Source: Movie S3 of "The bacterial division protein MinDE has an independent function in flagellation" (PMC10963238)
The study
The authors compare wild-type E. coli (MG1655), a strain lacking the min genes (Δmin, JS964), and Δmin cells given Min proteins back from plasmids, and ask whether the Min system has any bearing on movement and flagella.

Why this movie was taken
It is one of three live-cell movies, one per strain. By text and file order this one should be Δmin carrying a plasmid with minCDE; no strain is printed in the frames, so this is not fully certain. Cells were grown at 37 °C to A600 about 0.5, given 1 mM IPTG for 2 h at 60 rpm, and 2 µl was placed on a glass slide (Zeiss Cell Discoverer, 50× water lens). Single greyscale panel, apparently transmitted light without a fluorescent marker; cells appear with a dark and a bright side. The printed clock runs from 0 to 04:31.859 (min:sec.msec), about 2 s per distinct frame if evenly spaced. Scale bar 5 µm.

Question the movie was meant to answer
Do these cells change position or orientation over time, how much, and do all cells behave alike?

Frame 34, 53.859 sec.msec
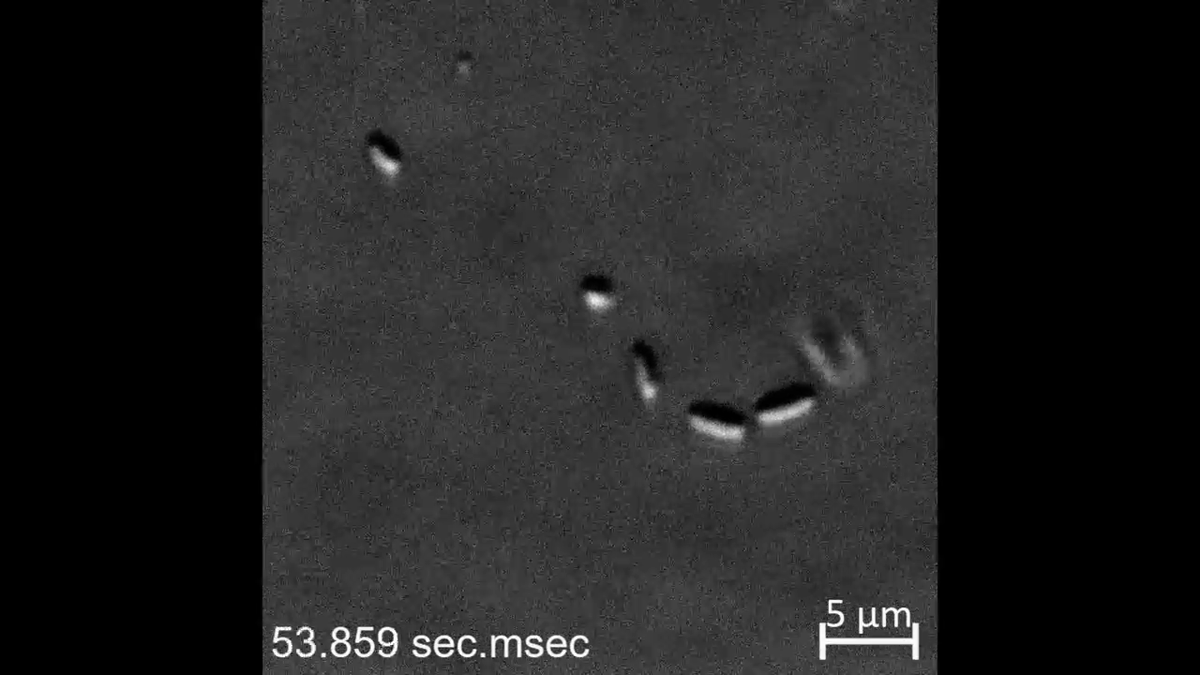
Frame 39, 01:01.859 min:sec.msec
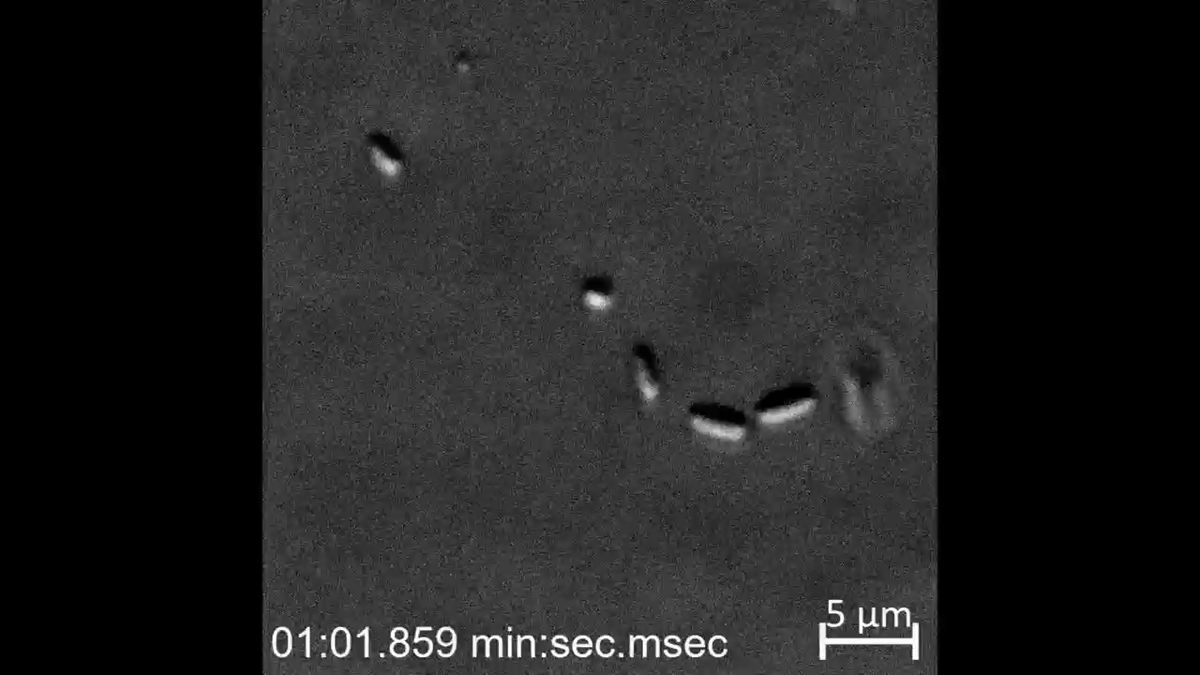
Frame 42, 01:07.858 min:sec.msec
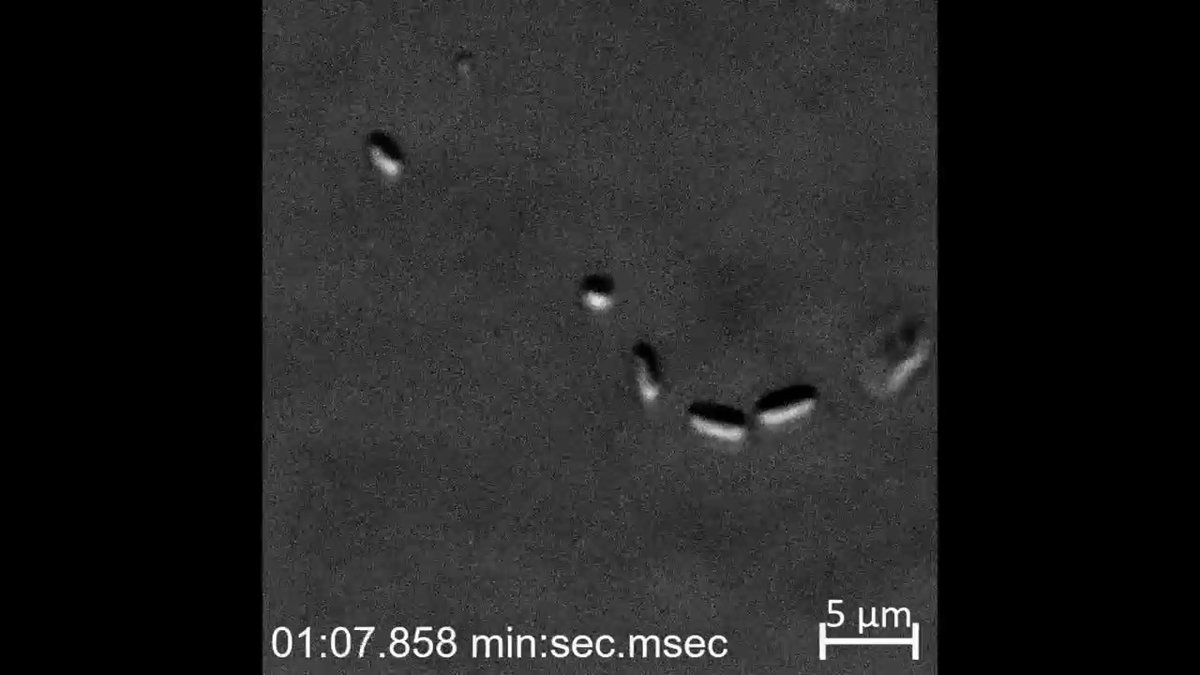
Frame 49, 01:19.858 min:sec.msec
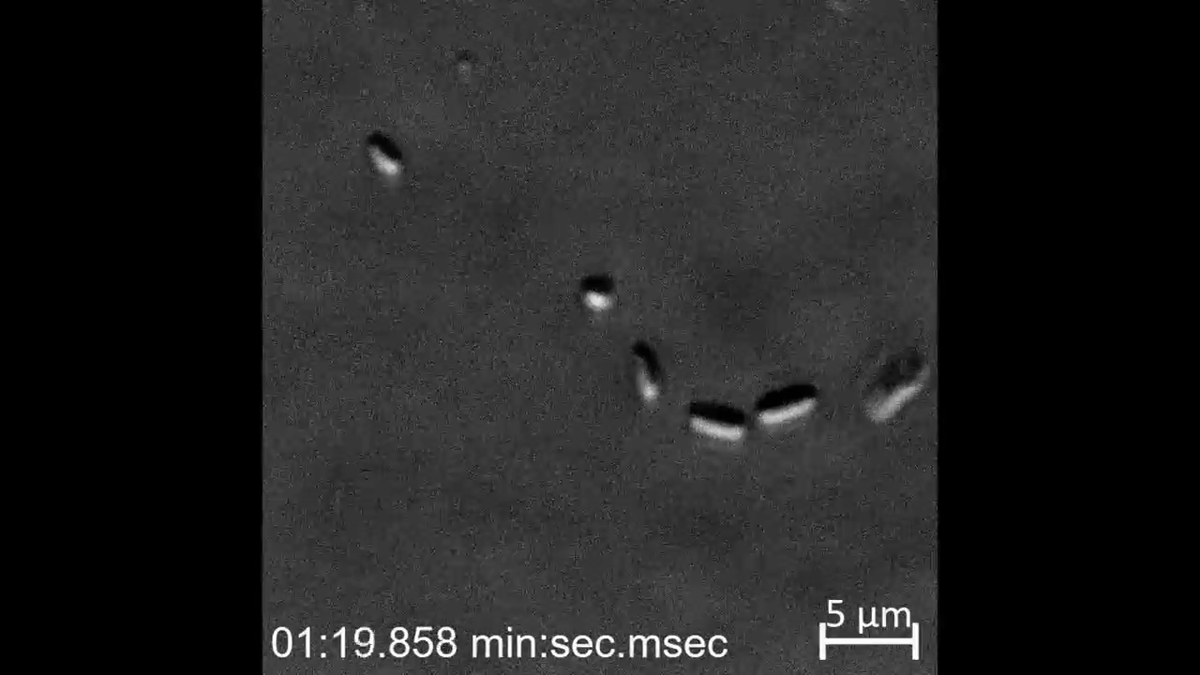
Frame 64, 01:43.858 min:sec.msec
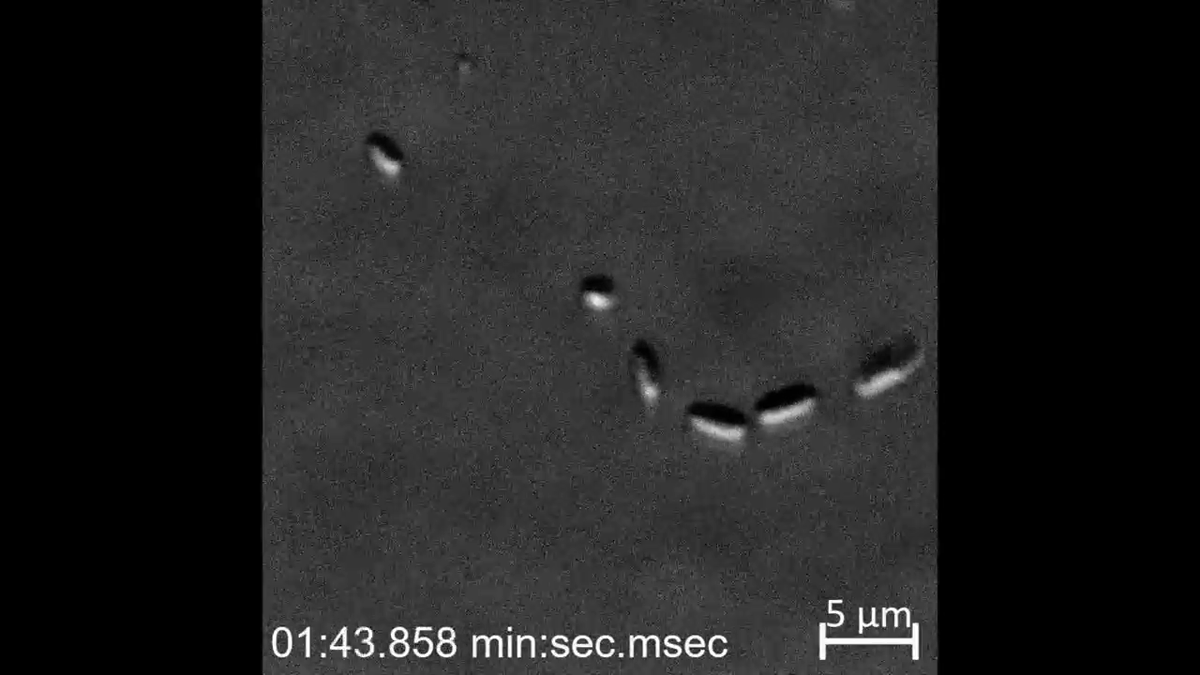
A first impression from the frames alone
The free cell turns even more sluggishly than it drifts, as if it were longer than its visible body. Seen: between about 68 and 148 s the axis stays within roughly 0-65° of one direction. Many 2 s changes are only 10-15°, and from about 218 to 248 s the samples stay steep within about 30°. Larger swings (about 50° at 56-58 s, 40° at 194-198 s) do occur. Known: a free rod about 3 µm long should turn by roughly 30-40° rms in 2 s (my estimate), and rotational drag rises about with the cube of length, so attached filaments slow turning much more than drift. Inference: turning looks slowed perhaps 5-10 fold in the quiet periods, against about 3 fold for translation. Long flagella, idle or weakly driven, would do this and would be an indirect sign of flagella that this unlabelled movie cannot show. Wall drag, a soft tether or a fimbrial halo are alternatives. Angles were read by eye from sampled frames of one cell.

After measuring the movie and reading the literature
A drifting bacterium that turns unusually little, at times
One loose E. coli cell, in 2 of 4 stretches of one movie, turned clearly less than its drift would predict for a free rod of its size; the cause is untested, and because the effect comes and goes a passing soft attachment near the glass is somewhat more likely than long flagella.

The tests that would decide the cause (labelled flagella, cells without flagella at the same depth, many free cells) cannot be run on these movies. What can be settled is whether the cell really turns too little. In one cell, in 2 of 4 windows, it does.

The movie has 137 distinct frames, 2 s apart, with negligible drift. Because blur misleads simple shape measurements, I matched each frame to simulated DIC images of a rod at all angles, tilts and depths. Angles were recovered to about 1° on synthetic rods, and stuck neighbours jittered by at most 1.4°.

A free 3 µm rod should turn about 42° and move about 1.5 µm in 2 s. Between 68 and 136 s this cell turned 8.9° and moved 0.67 µm: rotation slowed 22-fold, translation 4.9-fold. One drag factor for both does not give that difference. From 218 to 246 s the mismatch is 3.8. From 194 to 216 s it is 2.2, and from 42 to 66 s 1.1; neither differs from chance. One caution: in the quiet window the cell seemed to move more across its axis than along it, opposite to a free rod. If focus changes inflated that, the true mismatch is nearer 2.

A permanently attached filament should act in every window. The 42-66 s window speaks against that, but it is short, blurred and dominated by a few large swings. Position levels off in the quiet window and angle levels off in 218-246 s, as a soft, passing hold would give; yet no window shows both. The cell sits within half a micrometre of the stuck cells' fitted focus in 34 of 35 quiet frames, and one Δmin cell changes from stuck to end-pivoting. An intermittent hold near the glass is therefore my best guess, at about even odds.

Flagella remain possible: an 8 µm effective rod with 3-fold general drag fits the quiet window, about a third of such cells are flagellated, and a flagellum could itself be the tether. Wall drag alone looks insufficient, but exact near-wall values were not computed. Neither of the two other movies has a comparable cell.

The paper does not analyse this behaviour. Tether-confined Brownian motion of bacteria is known. What remains is one measured cell with an unsettled cause.

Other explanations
1. Passive long flagella or trailing bundle (the reader's idea), about 25%. For: an 8 µm effective rod gives 7.7-fold and 1.5-fold, ratio 5.1; with about 3-fold general drag that fits the quiet window. The paper plots about a third of Δmin + minCDE cells as flagellated (Fig 2C). Against: a permanent drag body should act in all windows, yet 42-66 s gives 1.1 (13 blurred frames, few large swings); it does not explain the levelling off. A flagellum that sticks now and then merges with the best explanation.
2. Wall drag alone, about 12%. For: near the stuck-cell focus. Against: one common drag factor is rejected in 2 of 4 windows; but exact near-wall rod resistances were not computed, and if crosswise motion is inflated the excess shrinks to about 2.
3. Measurement artefact, about 8%. Against: synthetic and stuck-cell checks. For: the synthetic rods share the optical model; late frames are defocused with ambiguous focus sign; crosswise motion exceeds lengthwise motion.
4. Weak active swimming or entanglement with the neighbouring pair, about 5%. For: the cell lingers near the pair's end. Against: no directed runs seen.

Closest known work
Nearest: PMC5491521 (opened by passages): Brownian motion of adhering bacteria confined by detaching and re-attaching tethers, MSD levelling off within about 10 s. Same: motion that becomes confined. Differs: tens-of-nm vibration of firmly adhering cells, no orientation. What is left as new: only the comparison of turning with drift in a single loosely moving E. coli.
PMC8755817 (opened by passages): flagellated, poorly motile E. coli JM109 near surfaces move Brownian-like with linear MSD; centres only, no orientation.
PMC3329434 (opened by passages): active rotational diffusion during tumbles; gives 0.16 rad²/s for a passive sphere of radius 1 µm.
PMC12802323 (opened by passages): flagellar rotation and surface departure of Pseudomonas under flow.
PMC6126814 (opened by passages): bundle stability and directional persistence of swimming Salmonella.
No paper using the turning-to-drift ratio of a weakly motile cell as a sign of flagella was found, in a limited open-access search.

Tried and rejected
Moment angles in S3: biased by defocus, replaced by template matching. A first fitting script gave no output. Centres in a check were offset by a wrap error, corrected in a check and independently repeated in a check. Focus contrast as a simple cause: no significant correlation, though low-contrast frames turned more (18.5° against 12.6° rms), which may be depth or noise. S1 moment angles cluster near vertical in defocus and are not a reliable control. Frames before 42 s were excluded for compression blocks and 138-192 s for clipping or absence.

